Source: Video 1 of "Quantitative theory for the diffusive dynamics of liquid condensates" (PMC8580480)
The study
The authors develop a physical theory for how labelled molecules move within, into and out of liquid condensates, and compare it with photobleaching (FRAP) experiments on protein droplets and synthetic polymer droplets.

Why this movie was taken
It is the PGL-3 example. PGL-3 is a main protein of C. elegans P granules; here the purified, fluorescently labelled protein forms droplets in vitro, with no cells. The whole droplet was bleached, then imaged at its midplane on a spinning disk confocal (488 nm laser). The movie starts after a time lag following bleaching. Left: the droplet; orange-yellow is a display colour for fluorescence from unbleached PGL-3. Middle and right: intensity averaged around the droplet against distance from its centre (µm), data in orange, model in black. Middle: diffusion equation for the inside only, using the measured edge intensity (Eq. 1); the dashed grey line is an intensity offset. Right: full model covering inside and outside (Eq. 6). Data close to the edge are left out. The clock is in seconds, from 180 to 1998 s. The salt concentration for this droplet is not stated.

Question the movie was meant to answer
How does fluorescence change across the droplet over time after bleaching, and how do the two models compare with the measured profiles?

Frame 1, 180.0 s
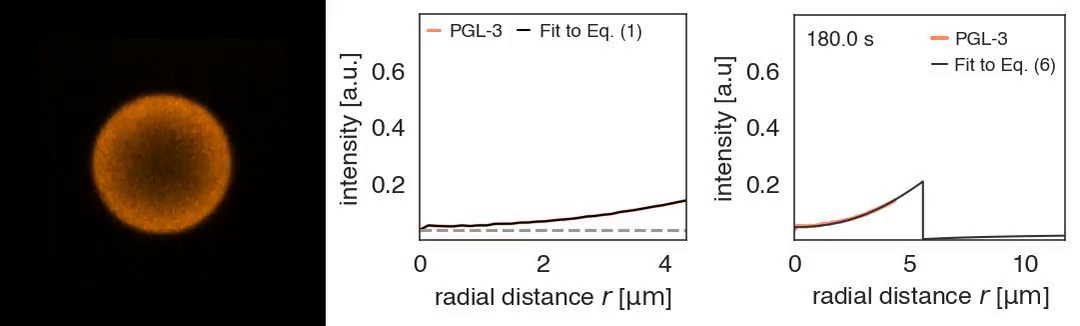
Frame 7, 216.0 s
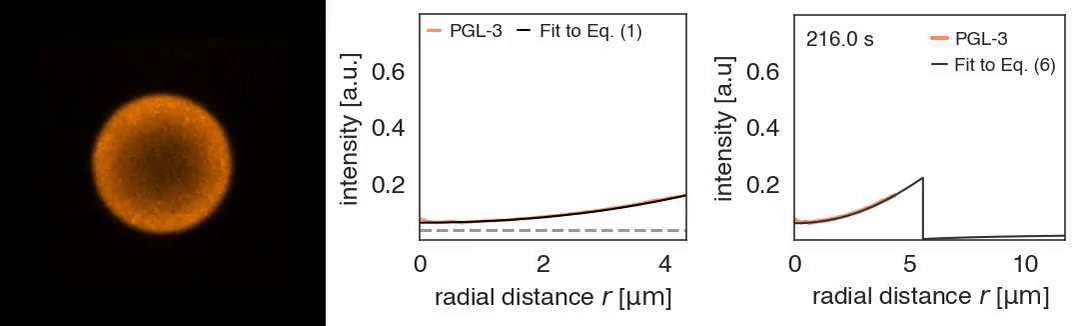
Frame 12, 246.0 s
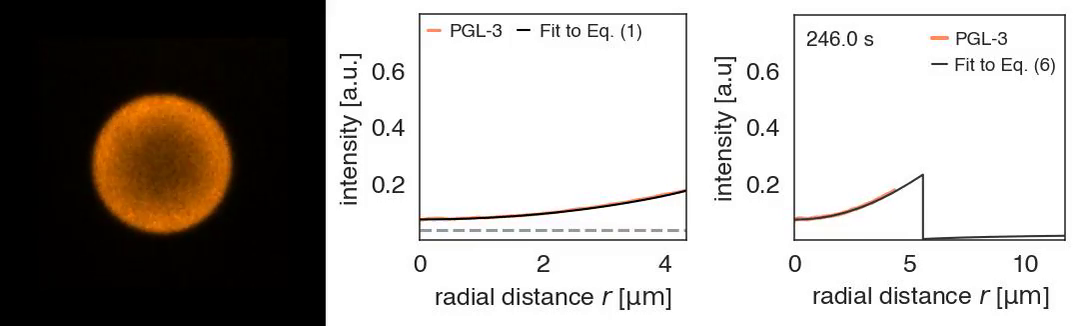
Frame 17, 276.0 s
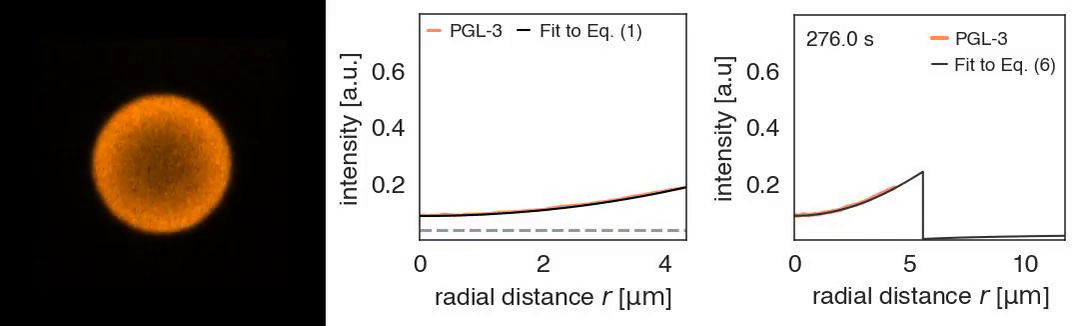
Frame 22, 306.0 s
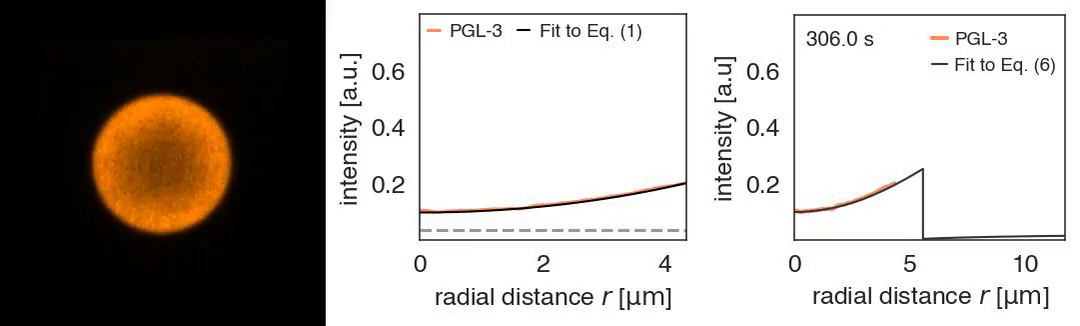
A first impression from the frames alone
The interior evens out well before the droplet fills, so supply looks unexpectedly slow. Seen: the core rises to about 93% of the 4.3 µm recovery while the whole profile is still climbing at 1998 s. Inference: internal mixing takes about 230 s (R about 5.5 µm, D about 0.0135 µm²/s), against a filling time of roughly 1000 s or more. The small outside values in Eq. 6 would then imply only tenths of a µm²/s in the dilute phase, slow for a free protein. Interface resistance, PGL-3 assemblies in the dilute phase, competing droplets or a nearby coverslip are candidates. No outside data are plotted, so this movie cannot separate them.

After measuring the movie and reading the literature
Slow droplet refilling needs no hidden barrier
In one filmed PGL-3 droplet, mixing inside was about four times faster than refilling from outside, and the very high concentration of protein in such droplets could explain most or all of that slowness, although the outside fluid and the droplet surface were not measured.

What cannot be tested comes first: this movie contains no dilute-phase data, no second radius and no salt value, so the cause of slow refilling is inferred.

Seen, in 1 of 1 PGL-3 droplets: the core reaches 95% of the 4.1 µm value by 1998 s while the whole profile is still rising. A simple supply model gives a mixing time of 227 s and a filling time near 1000 s, though both processes matter at a Biot number of 0.74. The filling time doubles if recovery must reach the pre-bleach level. Both coacervate movies, 2 of 2, show the same ordering with ratios of 4 and 7, so the pattern is not special to PGL-3.

The reader then inferred outside diffusion of only tenths of a µm²/s. That number follows from the partition coefficient of about 40-50 implied by the drawn curve. Refitting the orange data with a free plateau, partitioning of 50 to 4600 works about equally well and outside diffusion ranges from 0.25 to 43 µm²/s. The authors show this trade-off in Fig. 4f and state that realistic outside diffusion requires unexpectedly high partitioning, naming geometry and interface resistance as possible reasons. The puzzle is in the source paper.

One result goes against my reading. If the plateau is held at the pre-bleach level, fits prefer partitioning near 50, with outside diffusion of 0.18-0.19 µm²/s. High partitioning therefore needs a reduced plateau near 0.7. Bleaching around the droplet or a finite reservoir could do this, but neither was tested.

Independent measurements nevertheless favour high partitioning: about 1000-fold for untagged PGL-3 at 75 mM KCl, and perhaps 4600-fold if a dilute concentration from another laboratory and salt is used. With a coverslip factor and free plateau, these imply 12-68 µm²/s, against a rough expectation of 31-56 for tagged monomer to hexamer. At the lower enrichment a several-fold shortfall can remain, which an interface barrier or assemblies could fill. At one radius, quasi-steady supply and a barrier are the same term. For this droplet any barrier must have a conductance of at least about 0.0008-0.0018 µm/s, well above the published LAF-1 case.

Recovery against radius, with diffusion and partitioning measured in the same sample, would decide. The observation is real and ordinary, the discrepancy already discussed by the authors, and a special barrier is neither required nor excluded.

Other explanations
1. Interface resistance with a substantial share (about 25%). For: at P 1000 and D_out 30-50 the dilute phase supplies only 30-50% of the resistance. Against: at P 4600 nothing is left. At one radius, quasi-steady supply and interface resistance are the same boundary term, so this movie cannot separate them.
2. PGL-3 assemblies outside (about 25% as a noticeable contributor). For: D1-D2 fragments form up to hexamers at 50-100 nM. Against: a hexamer slows D only about two-fold by my estimate; large assemblies untested.
3. Coverslip: expected, at most two-fold in the paper's simulations.
4. Neighbouring droplets: unbleached ones speed recovery in the paper's simulations; bleached surroundings might lower the plateau. None visible; untested.
5. Imaging bleaching or a finite reservoir: could lower the plateau; authors call imaging bleaching minimal; untested here.
6. Truly low P near 50 with D_out of tenths (about 10%): favoured by fits only if the plateau is 1; against it, the measured enrichment of about 1000.
7. Digitising or display artefact: unlikely; the pattern far exceeds the 0.004 pixel error.

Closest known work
Nearest: PMC8580480 (source, opened), same data and same discrepancy.
PMC11424094 (passages opened): formula adding mixing, dilute and interface times; LAF-1 at R = 1 µm recovers in about 1.3 h against 64 s predicted. Same logic, different protein; it notes Folkmann 2021 attributing slow PGL-3 coarsening to a conversion-limited flux (Folkmann not opened).
PMC13645380 (passages opened): theory of rate-limiting steps; cites Hubatsch et al. 2025 (eLife RP106842), not found by my searches and not opened, so it may already treat this.
PMC12669041 (passages opened): PGL-3 about 1000-fold enriched; no exchange kinetics in passages read.
PMC13121748 (passages opened): dilute PGL-3 about 0.25 µM, D1-D2 oligomers; no FRAP comparison in passages read.
Left as new: only the arithmetic combining this droplet with those later values.

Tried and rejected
- Claim that P of 300-3000 fits better than 50: withdrawn. It held on the Eq. 1 curve with a free plateau (0.0012-0.0014 against 0.0037), but orange data do not discriminate, and with plateau 1 they favour 50.
- P = 10: poor with any plateau (rms 0.009).
- Starting the model at 0 s instead of 180 s, because the outside is already depleted at 180 s: free-plateau D_out/P changes by 9-30%, D_in by under 4%; plateau-1 fits get worse.
- Reading the dilute phase or kinetics from image colours: rejected (halo, saturation).
- Treating the drawn outside curve as a measurement: rejected; only inside data are fitted.
- Colour traces were incomplete in the middle panels and almost absent in Video 3, so the coacervate fits rest on Eq. 1 curves.

